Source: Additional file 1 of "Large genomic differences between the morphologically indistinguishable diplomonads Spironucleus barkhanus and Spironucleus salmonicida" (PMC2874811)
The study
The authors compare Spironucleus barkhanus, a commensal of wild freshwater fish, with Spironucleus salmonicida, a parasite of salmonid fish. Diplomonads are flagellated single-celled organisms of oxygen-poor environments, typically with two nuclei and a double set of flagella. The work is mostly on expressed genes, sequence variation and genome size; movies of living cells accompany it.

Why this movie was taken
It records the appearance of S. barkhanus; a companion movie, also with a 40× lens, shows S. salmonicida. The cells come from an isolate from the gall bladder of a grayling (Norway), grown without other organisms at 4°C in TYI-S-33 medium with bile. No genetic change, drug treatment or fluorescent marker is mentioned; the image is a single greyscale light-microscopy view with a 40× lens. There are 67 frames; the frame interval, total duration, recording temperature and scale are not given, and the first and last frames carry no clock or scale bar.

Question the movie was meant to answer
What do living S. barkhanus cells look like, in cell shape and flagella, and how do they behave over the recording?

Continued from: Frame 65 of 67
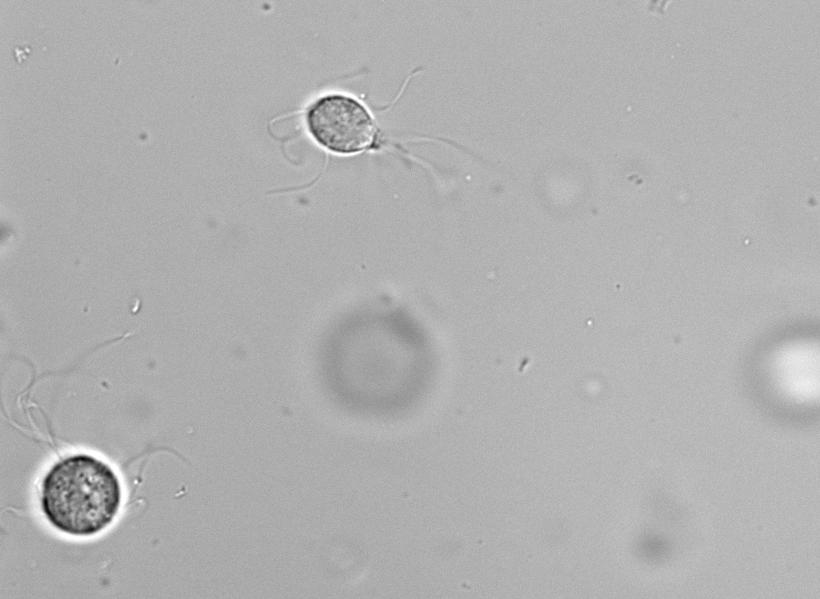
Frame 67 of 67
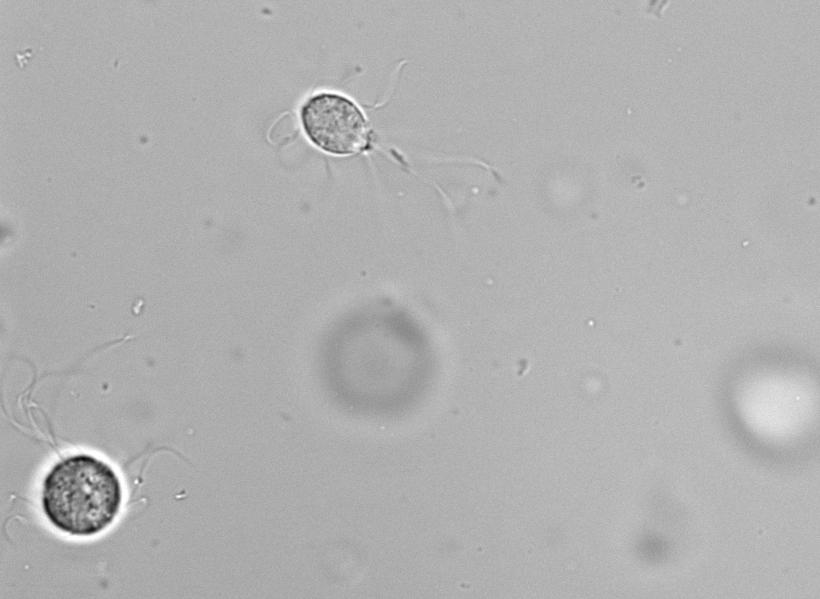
The ovoid cell is still spending much of its stroke on swaying. It swings toward one flank and back, and ends only about a tenth of a body length farther blunt end first. On that flank, the extended flagellum curves back and fades to short segments, while those ahead tighten from open hooks into a ring. The opposite flagellum first holds its bend, then swings more upright. This again fits poorly matched strokes.

At the narrow pole, two long filaments stay spread, keeping the recurrent pair the best reading, although a faint extra ray prevents a firm count. One now carries a dark thickening, probably an attached particle or a bend crossing focus.

The round cell's short flagella on one flank separate into a hook and a curl beside the fixed tangle, strengthening the case for residual beating. The blurred body turns from moving inward to moving along the edge, faster than the drift, and spreads as its depth changes, consistent with active swimming.

The movie thus shows a weakly steering ovoid swimmer and a nearly immobile round cell, but not what caused the rounding.

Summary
Living *S. barkhanus* cells swim by dynein-driven bending of flagella; diplomonads generally have six anterior and two recurrent ones. The ovoid cell moves blunt end first from frame 1 to 67, covering about three and a half body lengths beyond the round cell's drift. It trails long filaments from its narrow pole, so the blunt end is probably anterior, as in the companion movie of *S. salmonicida*. Its anterior flagella splay, curl and fold on both flanks, while the body sways, slips back (frames 15–16), turns by some forty degrees overall (mostly over frames 40–50) and rolls, carrying bright granules across it over frames 38–47. Progress is steadier over frames 55–60. Unequal strokes on the two flanks probably waste thrust, although fluid flow, nearby glass and contact with a rod-shaped particle (frames 33–35) could contribute.

The round cell keeps its long flagella in one tangle throughout and drifts by about 0.4 of its diameter. Its short flank flagella do move: one arches and reopens over frames 22–28, another loops out and folds away over frames 32–43, and those on one flank change repeatedly over frames 60–67. This suggests slow residual beating. A blurred body near the edge moves independently late in the movie and is probably another swimmer.

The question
The movie answers this partly. It clearly shows an ovoid, granular swimmer with a blunt leading end, shorter flagella on both flanks and long trailing filaments (frames 41, 60 and 67), alongside a round, nearly immobile cell (frames 1–67). Frames 25, 51 and 60 best support a recurrent pair, and about five anterior filaments separate around frames 16 and 65. No frame gives a firm count of eight, and nuclei are unresolved. Swimming is jerky and poorly steered, at about 0.06 body lengths per frame. Another *S. barkhanus* cell in the companion 20× movie covers roughly 0.3 per frame, so this ovoid may be slow for its species, but only if the frame intervals match. True speed and beat frequency cannot be obtained without scale or frame interval. Only two cells are sharp, so neither form can be called typical.

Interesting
1. The round cell may hold about 2.4 times the ovoid cell's volume, judging from outlines fitted the same way and assuming the ovoid is circular in cross-section. Rounding alone would not explain that; osmotic swelling or growth before division might. Confidence is low to moderate. Three-dimensional imaging, DNA staining and osmotic shifts would test this.

2. The round cell's long tangle stays fixed in shape while its short flagella fold and reopen. The tangle drifts along with the cell, which argues against long flagella being stuck to the glass; they may be entangled with one another, or flagellar groups may lose motility separately. Confidence is high for the fixed tangle and the flank movements, moderate for active beating and low for cause. High-speed imaging and viability dye would help.

3. The ovoid cell often shows a third ray at its narrow pole (frames 1 and 41), and a short one persists there over about frames 38–46, which makes motion smear alone less likely. It could be an anterior flagellum swept back or an extra flagellum before division. Confidence in any explanation is low. Tubulin and basal-body labelling with nuclear staining in fixed cells, plus high-speed imaging of live ones, would separate them.

